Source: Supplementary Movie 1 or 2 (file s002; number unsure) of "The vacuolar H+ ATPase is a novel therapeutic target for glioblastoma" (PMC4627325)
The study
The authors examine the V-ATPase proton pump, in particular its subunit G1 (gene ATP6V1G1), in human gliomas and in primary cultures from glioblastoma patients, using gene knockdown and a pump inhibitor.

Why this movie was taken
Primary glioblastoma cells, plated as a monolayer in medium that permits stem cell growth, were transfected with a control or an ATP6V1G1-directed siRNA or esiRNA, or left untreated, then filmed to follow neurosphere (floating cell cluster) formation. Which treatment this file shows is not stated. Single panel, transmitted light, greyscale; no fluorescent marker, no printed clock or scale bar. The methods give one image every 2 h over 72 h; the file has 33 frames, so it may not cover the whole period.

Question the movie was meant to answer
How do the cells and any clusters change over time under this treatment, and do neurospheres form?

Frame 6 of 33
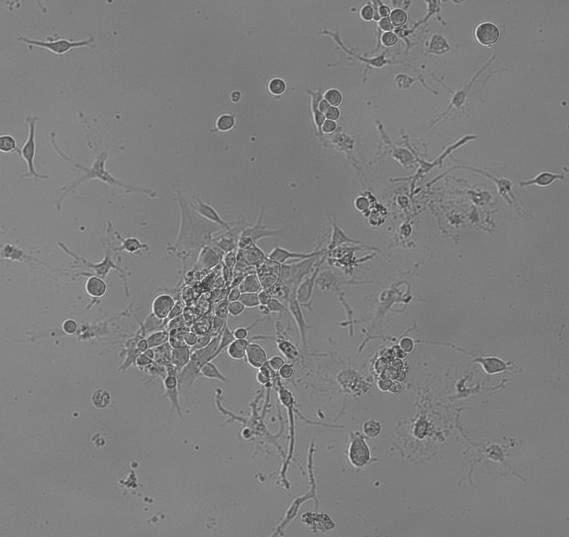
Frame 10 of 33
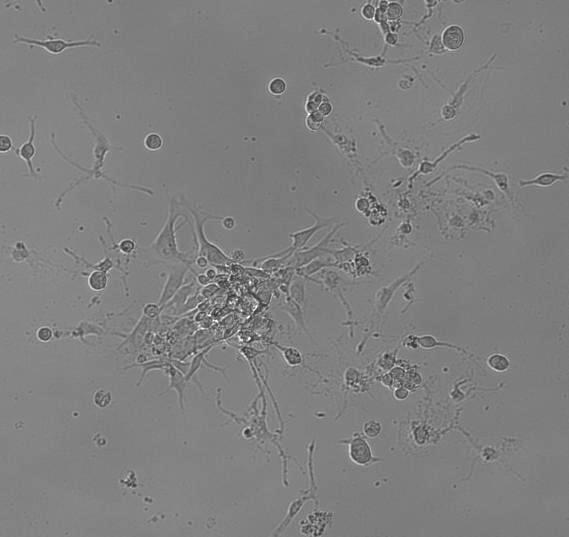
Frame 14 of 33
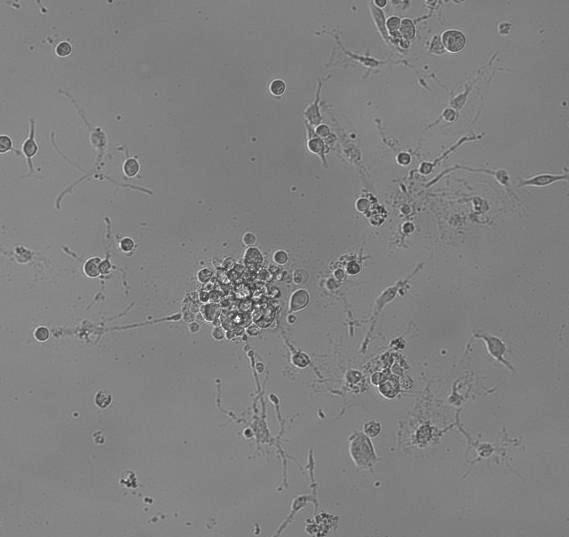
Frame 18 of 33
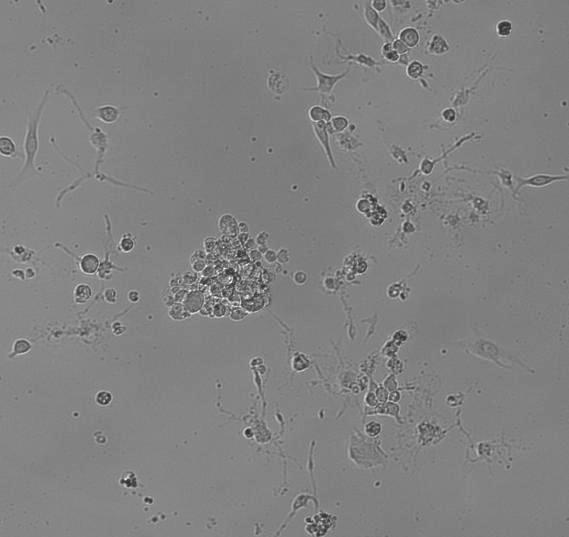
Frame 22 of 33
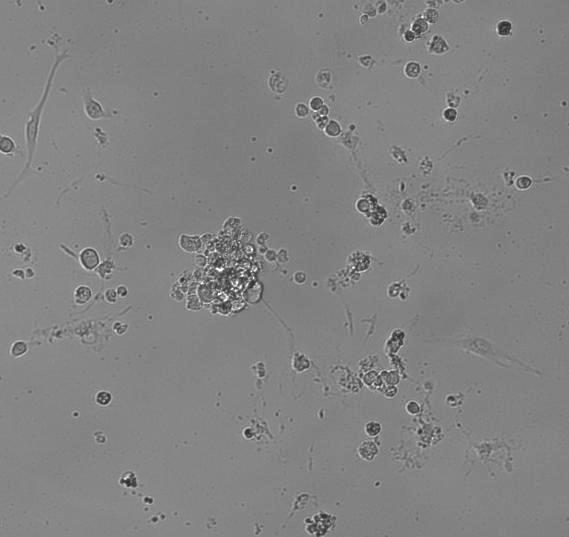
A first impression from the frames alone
Abrupt collapse of the mound coincides with rounding of a distant, unconnected bipolar cell. Seen: in frame 12 the mound still has broad spread cells on most sides. By frame 13 nearly all are gone, the mass is a compact ball, and only the upper-right bridge and a few thin tethers remain. In the same interval the far upper-left bipolar cell, spindle-shaped through about frames 3-12, becomes a small round body. No visible process links the two. The flat cell at right stays spread, so the response is not universal. Inference: this is either a contractility-over-adhesion threshold inside the mound with a chance coincidence elsewhere, or a field-wide trigger (medium handling, temperature, pH, a diffusible signal) acting on cells with different adhesion strength. The notes treat the collapse as purely local and mention the distant rounding only in passing.

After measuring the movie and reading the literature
Tumour-cell colony balls up suddenly; distant rounding coincidental
One spread colony of patient brain-tumour cells pulls into a compact ball within a single filming interval (nominally 2 h), but only 1 of 20 checked cells or cell groups outside it rounds up fully at the same time, so a trigger shared across the field is not supported.

What was not testable comes first. There is no force, myosin or adhesion readout, no acquisition log, and only one image per interval, nominally 2 h. A contractility threshold and the order of the two events are therefore untested.

The colony does collapse abruptly, once, in 1 of 3 movies. Its textured footprint shows no downward trend over frames 1 to 12, then loses 38.6% in one interval; the next largest drop is 6.7%. Flat cells border most of it in frame 12; frame 13 shows a ball held by an upper-right bridge and threads, and the bridge is gone at 14. No drift, brightness jump or splice explains it. Two cruder measures, frame difference and dense-core area, do not show a peak, because the colony is busy throughout and the ball is smaller.

The distant rounding is also real: the upper-left bipolar cell is bipolar to frame 12 and round in 13 to 15. It was already moving one interval earlier.

A shared trigger is poorly supported. Of 20 cells or cell groups I checked outside the colony, 1 rounds fully at 12 to 13, 1 partly compacts, 1 lengthens and 17 show no clear change, though some of these look degenerate. The partly compacting flat cell speaks mildly for a shared trigger; it had begun shrinking earlier and spreads again by frame 15. A small cluster that had balled up at frames 10 to 11 is re-spreading through 12 to 15. To frame 24, isolated cells round or lose processes in 5 of the other 22 intervals, by unblinded eye count, so one such coincidence has about a 1 in 4 chance. Several cells change over frames 18 to 20 without any collapse.

The best account, about 85%, is a local collective retraction plus coincidence. Cell death may contribute: many cells become granular later.

The paper's passages and Figure 4A report sphere counts and endpoints, not this event; Figure 3 and the supplement captions do not show it. Figure 4A's top T0 panel looks like frame 1 and is labelled V1G1 siRNA, yet that row shows the compact cluster, opposite to the bar chart. Treatment should not be used to interpret the collapse.

The nearest paper opened describes mesenchymal stem cells retracting gradually from an ordinary dish into spheres. What remains is the abruptness in one glioblastoma colony. Filming many colonies every 2 to 5 minutes would test it.

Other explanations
1. Field-wide trigger (handling, temperature, pH, diffusible signal): about 8%. For: same interval; 1 further cell of 20 partly compacts. Against: 17 of 20 show no clear change, one lengthens, a small cluster re-spreads, no shift or brightness jump. A weak trigger acting only on poorly attached cells is not excluded.
2. Hidden link from mound to the bipolar cell: about 3%. Against: the vertical bipolar cell and the tripod, both nearer the mound, do not round; the tripod looks degenerate, so it counts for little.
3. Cell death driving or aiding the mound's retraction: 20-30%, overlapping with the best explanation. For: many cells become granular remnants, the ball later hardly moves, and the paper reports apoptosis after knockdown in neurospheres. Against: no death marker here; treatment uncertain.
4. Splice, drift or focus artefact: under 2%.
5. Mitotic rounding of the bipolar cell: possible, no daughter pair seen in frames 13-16.

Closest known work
PMC7081039 (passages opened), nearest: human mesenchymal stem cells in serum-free medium on ordinary dishes attach, form a net, gradually retract pseudopodia, aggregate into spheres and detach, recorded live. Same: a spread connected network becomes a ball on an adhesive dish. Different: cell type; described as gradual. Left as new: the one-interval abruptness in 1 glioblastoma colony.
PMC9977464 (passages opened): collective detachment of ovarian cancer cells into spheroids; different tumour and gel model, no single-step collapse in passages read.
PMC5325344 (passages opened): patient glioblastoma cultures switch reversibly between adherent and sphere forms; no live timing in passages read.
PMC6815607 (abstract; a check returned only references): loosely attached MSCs migrate to form spheroids.
PMC11908352 and PMC11285874 (search abstracts only): tissue wetting and aggregate spreading, the reverse process.

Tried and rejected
Largest-object segmentation: merged tethers and neighbours and hit the window edge; a fixed-window footprint was used instead. Whole-field mean change: shows no peak at 12->13, and mound-area frame difference is also ordinary there (7.23, against 7.22 the interval before), since the mound is busy throughout; the collapse shows only in footprint. Dense-core area falls with the collapse (14,588 to 10,387 px above 14) rather than rising, so simple piling-up is not captured by that measure. p90 radius rises at 13 (132 to 146 px) because the window then weights tethers and neighbours, so it is not usable after the collapse. Regional ratios: blind to one rounding cell. Figure files are not in the sandbox, so Figure 4A was matched by eye. A literature search on V-ATPase and detachment found no direct match.

